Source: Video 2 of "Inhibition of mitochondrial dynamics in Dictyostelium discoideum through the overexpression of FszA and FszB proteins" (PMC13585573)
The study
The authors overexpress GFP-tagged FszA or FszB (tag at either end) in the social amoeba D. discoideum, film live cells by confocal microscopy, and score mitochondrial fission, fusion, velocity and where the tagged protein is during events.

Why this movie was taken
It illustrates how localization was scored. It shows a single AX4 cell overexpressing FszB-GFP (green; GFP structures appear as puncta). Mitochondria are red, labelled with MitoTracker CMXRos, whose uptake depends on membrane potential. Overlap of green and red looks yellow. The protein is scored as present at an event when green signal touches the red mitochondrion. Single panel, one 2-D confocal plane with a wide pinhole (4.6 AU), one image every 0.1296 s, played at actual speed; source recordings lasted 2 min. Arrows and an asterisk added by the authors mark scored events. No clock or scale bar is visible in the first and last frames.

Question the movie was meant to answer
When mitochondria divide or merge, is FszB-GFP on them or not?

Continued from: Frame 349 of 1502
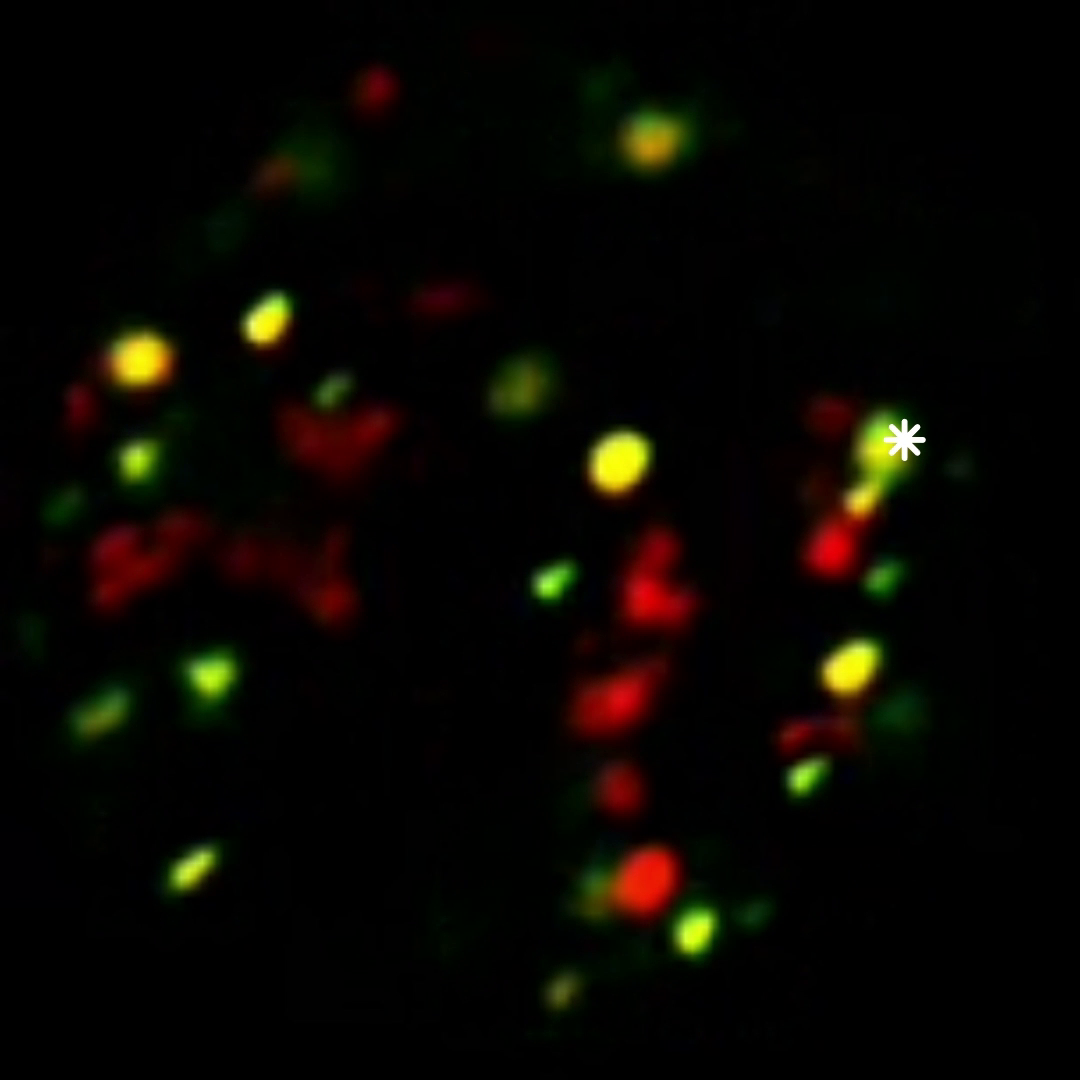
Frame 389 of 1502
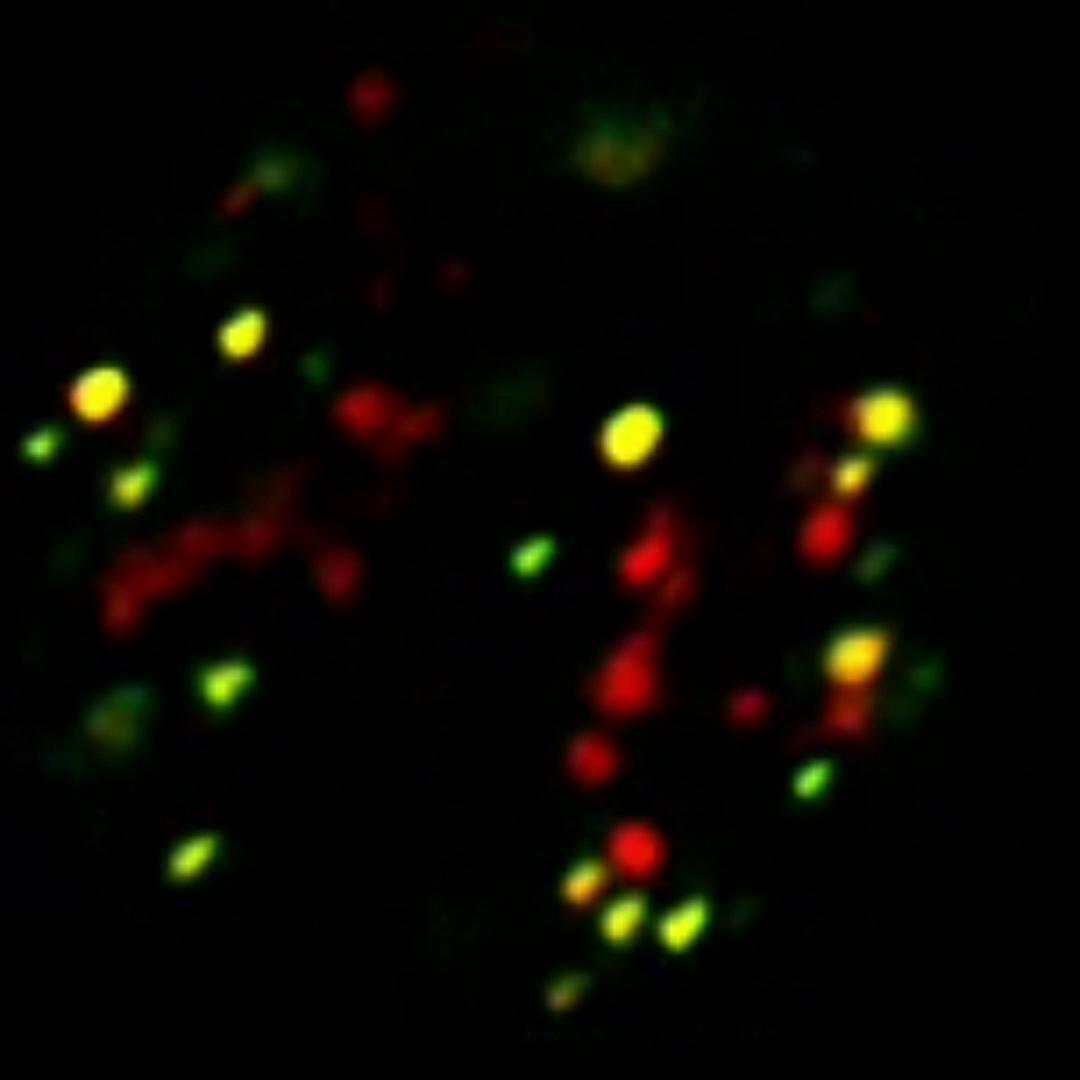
The once-asterisked pair now comes close to full separation. Over about 1.3 seconds the FszB-GFP-positive neck thins to a faint gap, while the larger body rounds up and the bead stays against the FszB-negative mitochondrion. Together with the earlier approach, this sequence fits kiss-and-run fusion with FszB present throughout, though sliding overlap remains possible.

The contact proposed as a fusion beside the lower punctum does not last. Within about half a second the small mitochondrion parts from its neighbour and rounds up, while the neighbour moves back against the large FszB-bearing mitochondrion. FszB is nearby but not detectably at the separation point.

In the FszB-negative chain, one mitochondrion tapers toward the group above until a thin MitoTracker-positive bridge appears to join them, a candidate fusion without detectable FszB.

Next to the large round mitochondrion, a blurred FszB-positive body gives way to two sharp ones. Both probably rose into focus, because they brighten as they appear, so division is not established.

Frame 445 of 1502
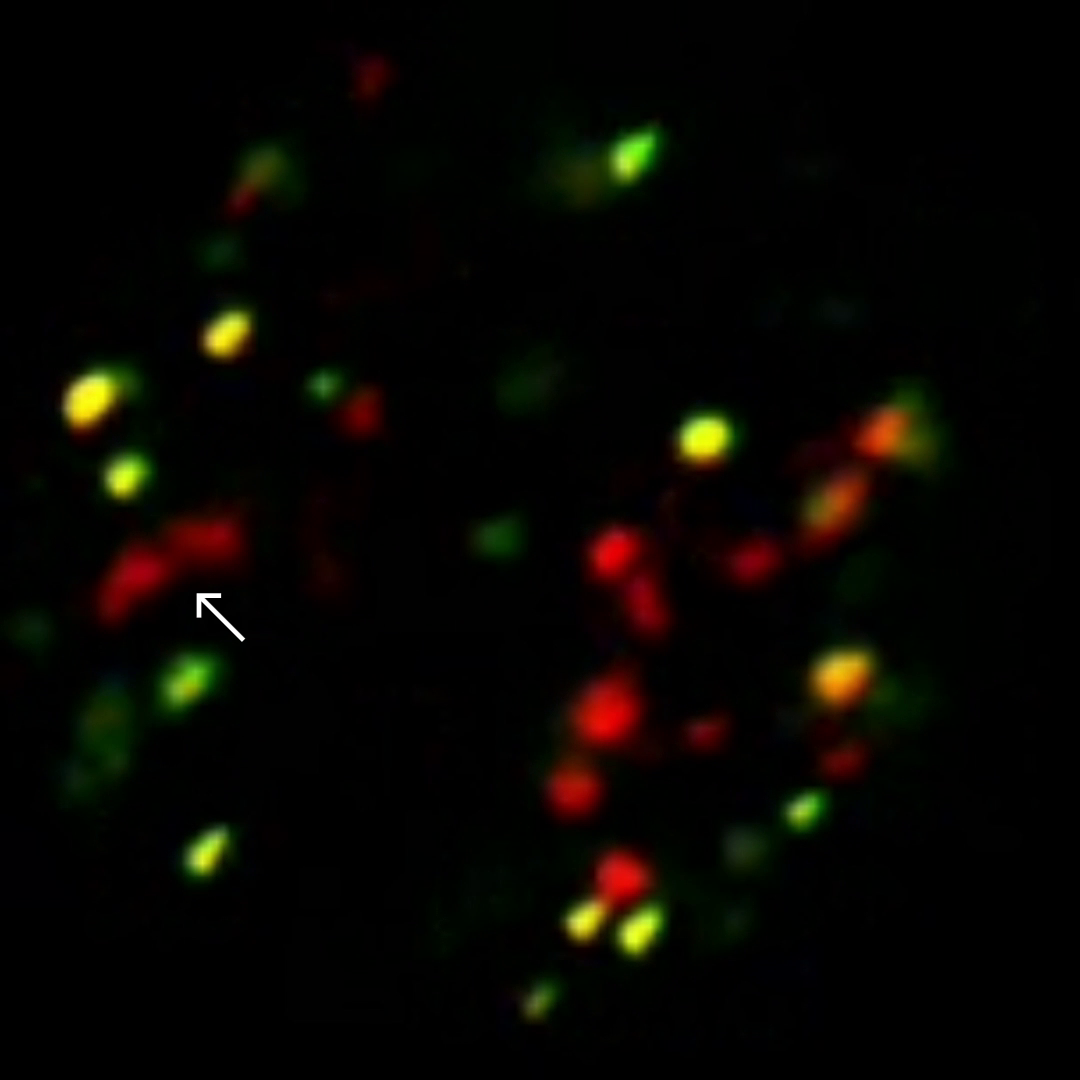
A mitochondrion without detectable FszB-GFP near the cell's edge is now marked by the authors' arrow, captioned as fission without FszB-GFP. Over about 2 seconds its lumpy, elongated body resolves into two thick segments joined at a notch. No FszB punctum touches that notch; the nearest stays clearly apart. The segments remain connected, so no division has happened yet, and this could still be a fold or two touching neighbours.

Across the cell, the FszB-positive bead slides onto the FszB-negative mitochondrion it was touching, and within about 1 second they form one elongated body with patchy GFP. This is a candidate fusion with FszB present, although a dim FszB-bearing body beside the bead also joins the overlap, so stacking at different depths would look similar.

The candidate fusion in the FszB-negative chain did not last: its bridge breaks, and the tapered mitochondrion rounds up as the gap widens. Below the asterisked pair's former site, a large FszB-bearing mitochondrion also separates from its FszB-negative neighbour, making stable fusion there unlikely.

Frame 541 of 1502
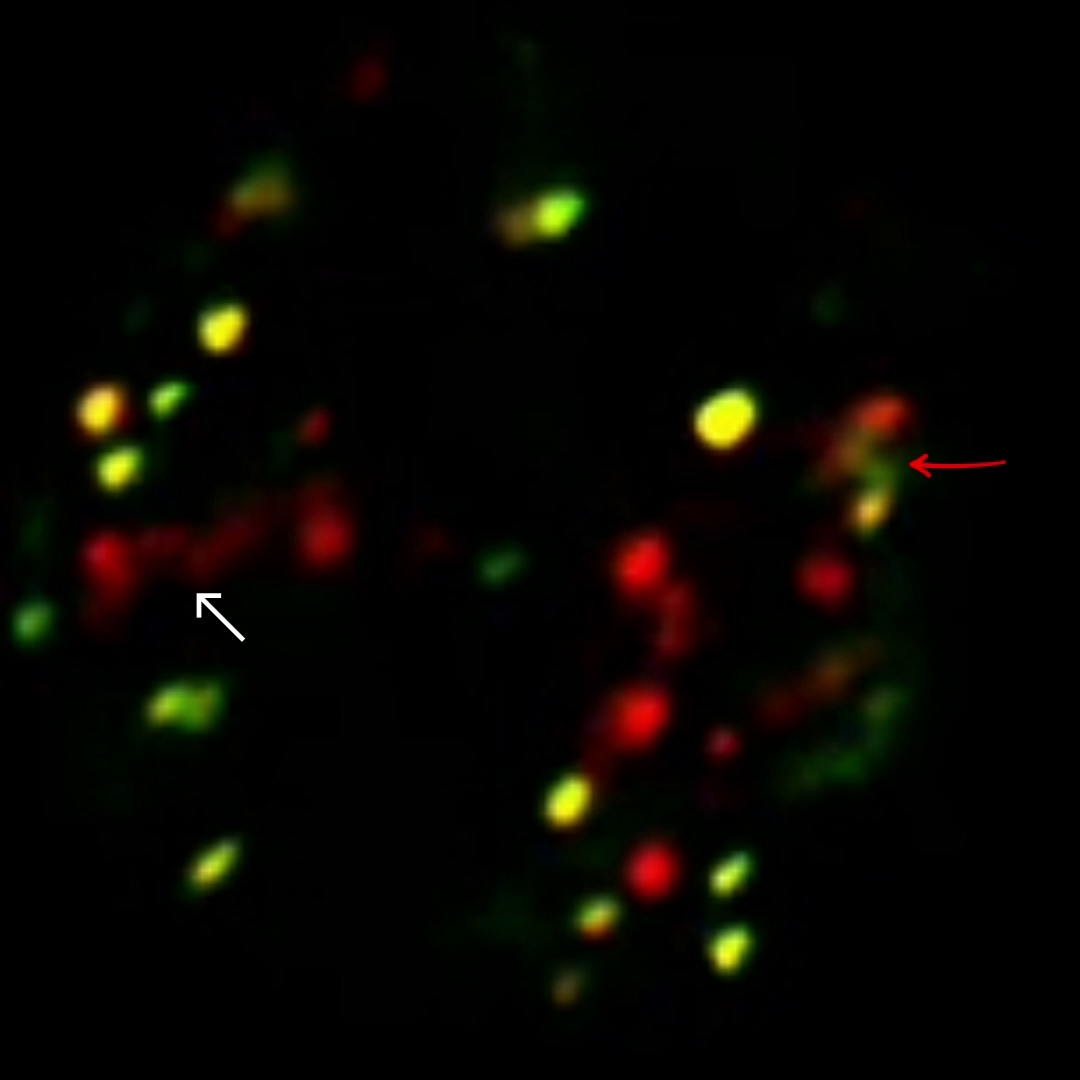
The arrowed mitochondrion without detectable FszB-GFP first closes its notch, so last note's division did not proceed there. About 2 seconds later it meets a round FszB-negative neighbour, and over the next second its middle draws out into a dim, beaded strand between two thicker ends. This could be fusion with the neighbour followed by stretching, or the constriction that precedes the fission the authors scored. No punctum touches the strand, but its ends have not clearly separated.

At the new arrow, captioned as fission with FszB-GFP, FszB lies between a MitoTracker-rich mitochondrion and a small FszB-bearing one. That compact body emerges from the patchy mitochondrion described earlier, weakening the case for stable fusion there. FszB is present at this contact, but membrane continuity is unresolved and no scored separation has yet occurred.

In the chain called FszB-negative, one mitochondrion gains GFP along one side and within about 2.5 seconds a compact FszB-bearing body occupies its place. Import cannot be that fast; a hidden focus probably turned into view, or another mitochondrion moved over it. "FszB-negative" therefore applies only to the visible plane.

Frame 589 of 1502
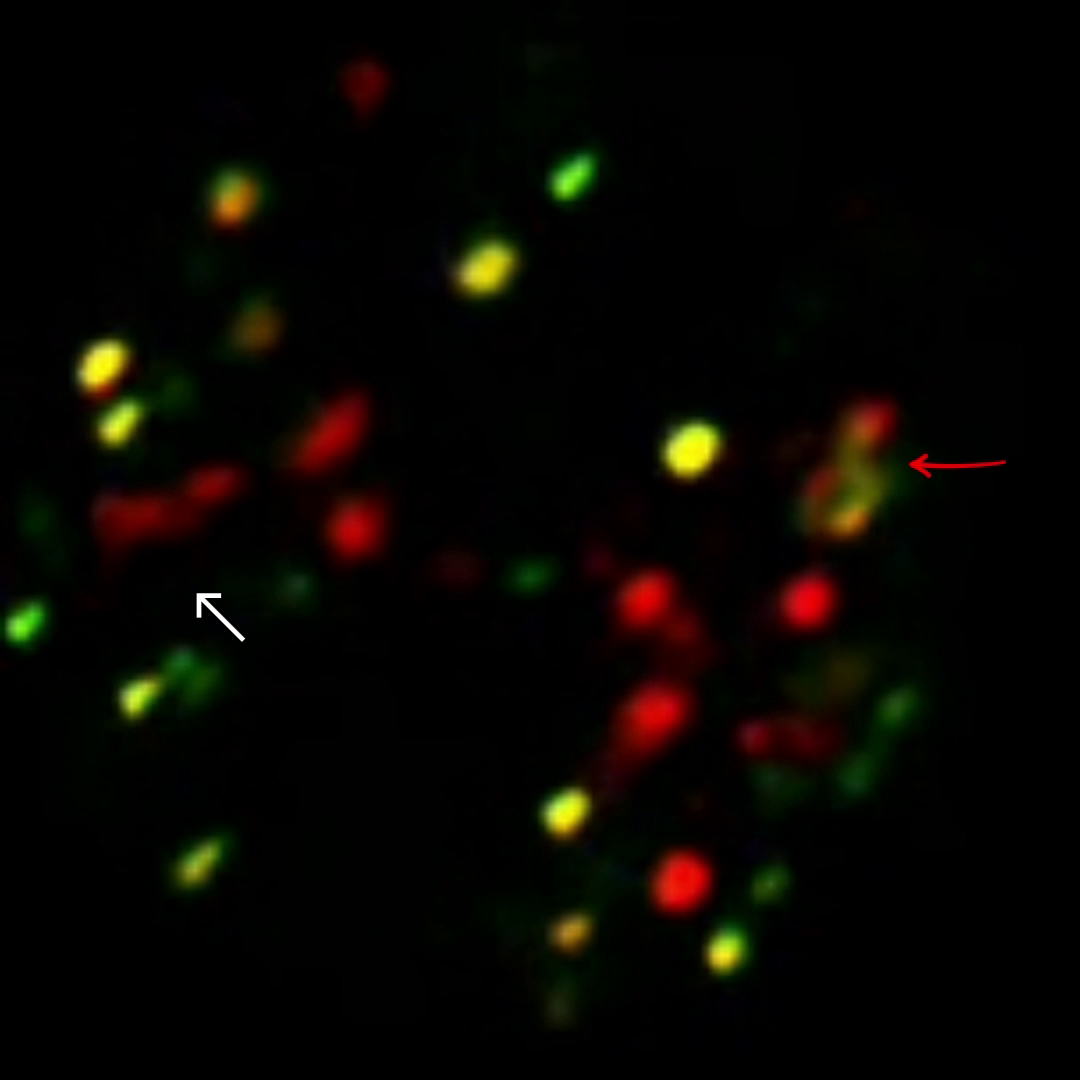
The white-arrowed mitochondrion now divides in the way the authors scored, with no detectable FszB-GFP at the break. Its thin strand stays continuous for about 0.5 seconds, parts within the next 0.3, and leaves a gap that widens for about 0.7 more. GFP along the strand stays close to background while nearby puncta are intense. One product remains a two-lobed body. The other contracts away from the round neighbour and meets a small mitochondrion above, forming a single tapered body, possibly a fusion that also lacks visible FszB. The nearest puncta stay clear of both sites. Separation of touching neighbours is still possible.

At the other arrow, where fission with FszB-GFP was scored, the parts first come together: the small FszB-bearing body closes onto the MitoTracker-rich mitochondrion within about 0.8 seconds. They stay joined, with FszB-GFP curving through the contact, as fusion, folding or overlap would each produce.

Near the cell's far edge, two FszB-bearing bodies separate: one is well charged, the other FszB-rich but MitoTracker-poor. They may have divided unequally, but their signals shift as they part, so overlapping bodies sliding apart fit equally well.

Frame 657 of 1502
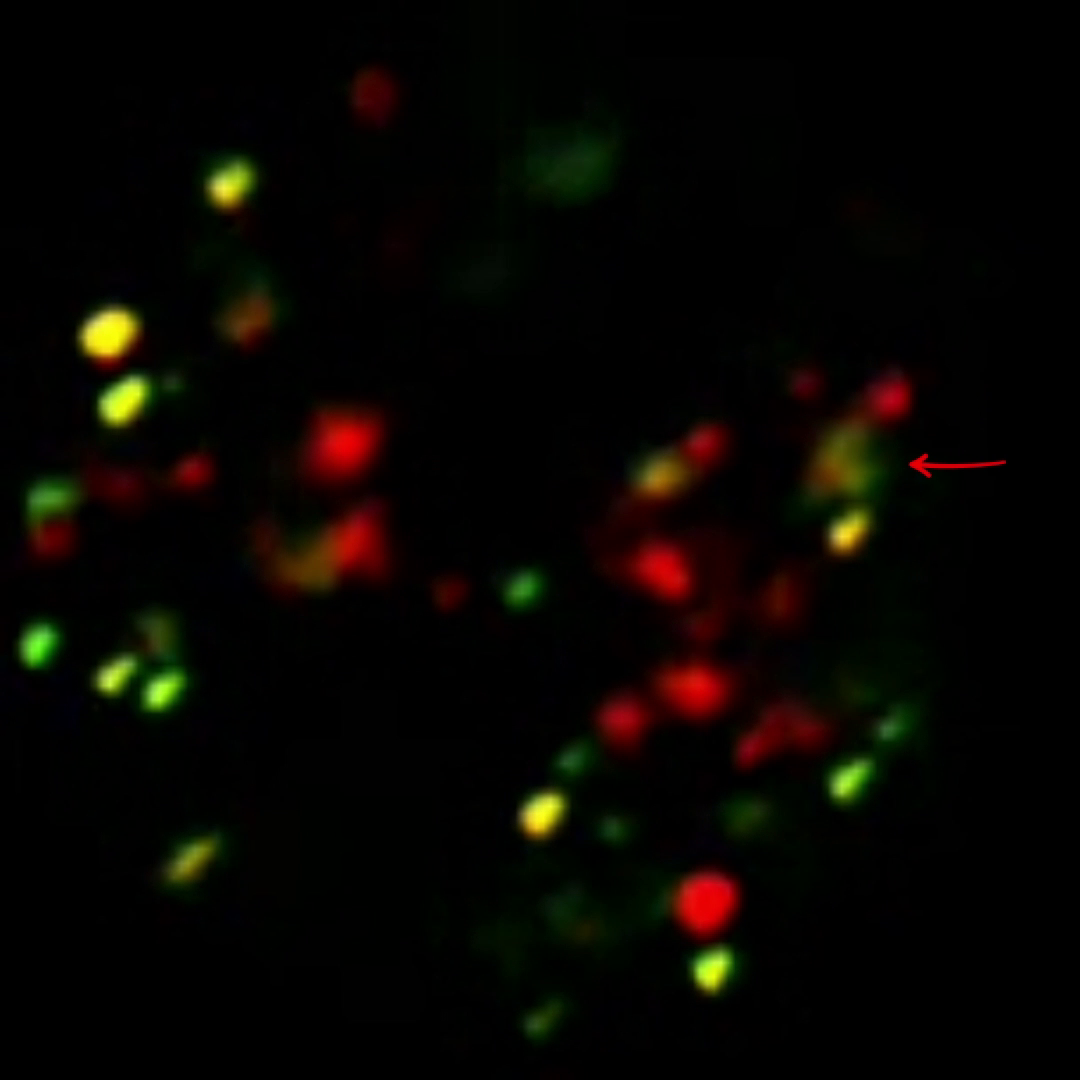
The body at the remaining arrow, scored by the authors as fission with FszB-GFP present, now comes apart. It stays joined for about 0.8 seconds, then over about 1.5 seconds the MitoTracker-rich part draws off above and a compact FszB-bearing mitochondrion separates below, leaving a gap. A broader FszB-bearing body remains between them, so FszB-GFP touches both separations. Because the parts were still coming together about 3 seconds earlier, transient fusion fits as well as division, and overlapping bodies sliding apart could look similar.

The two-lobed product of the white-arrowed fission breaks into smaller, dimmer pieces. An FszB punctum sharpens beside the outermost piece only after they begin to separate, probably coming into focus, so it need not have driven the break.

Beside the paired large FszB-negative mitochondria, a diffuse FszB-bearing body drifts in and contacts the lower one within about 1.5 seconds: a candidate fusion with FszB present, or docking. In the chain, a tapered mitochondrion's tail resolves into a separate lobe without detectable FszB, another candidate division.

Toward the far edge, one FszB focus blurs broadly while its neighbour fades, suggesting movement out of focus.

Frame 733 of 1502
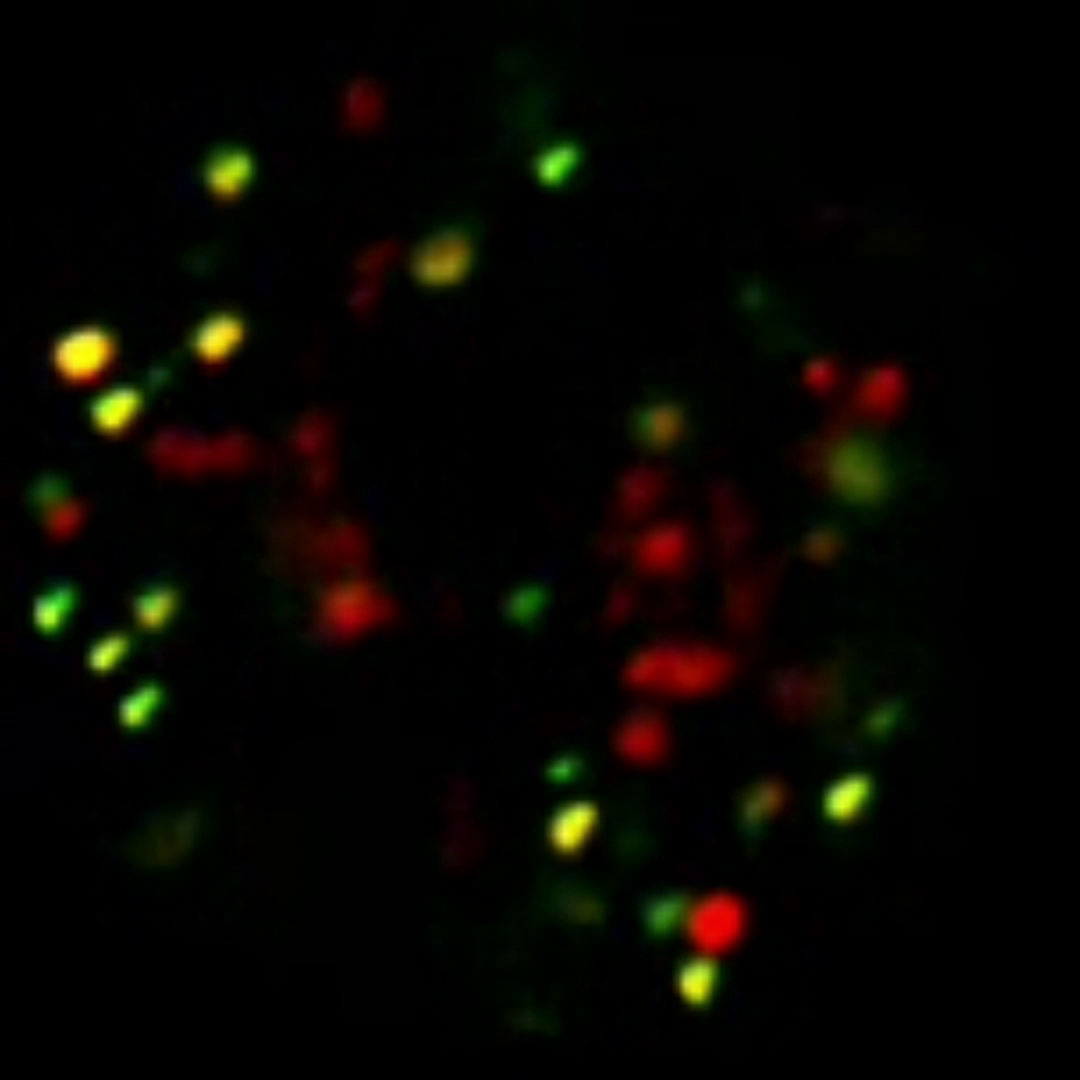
Mitochondria without detectable FszB-GFP make an apparent end-to-end connection here, then lose it. The paired large ones draw together over about 1.2 seconds and, within another half second, form one bent chain with the thin, beaded mitochondrion beside them. Less than a second later a gap cuts off the beaded part, while the upper large mitochondrion thins and dims. No punctum touches either junction. This fits transient fusion followed by division without visible FszB, but touching neighbours moving through the plane would look similar.

The previous note's candidate fusion with the diffuse FszB-bearing body now looks weaker: that body fades beside the lower mitochondrion without clearly passing on its GFP, so it probably left focus.

In the other chain, two mitochondria gather into one elongated FszB-negative body, another candidate fusion. Toward the far edge, the blurred FszB focus sharpens again, supporting movement through focus rather than dispersal. A punctum also comes to rest against the large round mitochondrion, which already has an FszB-bearing body touching its other side; docking is all that can be inferred.

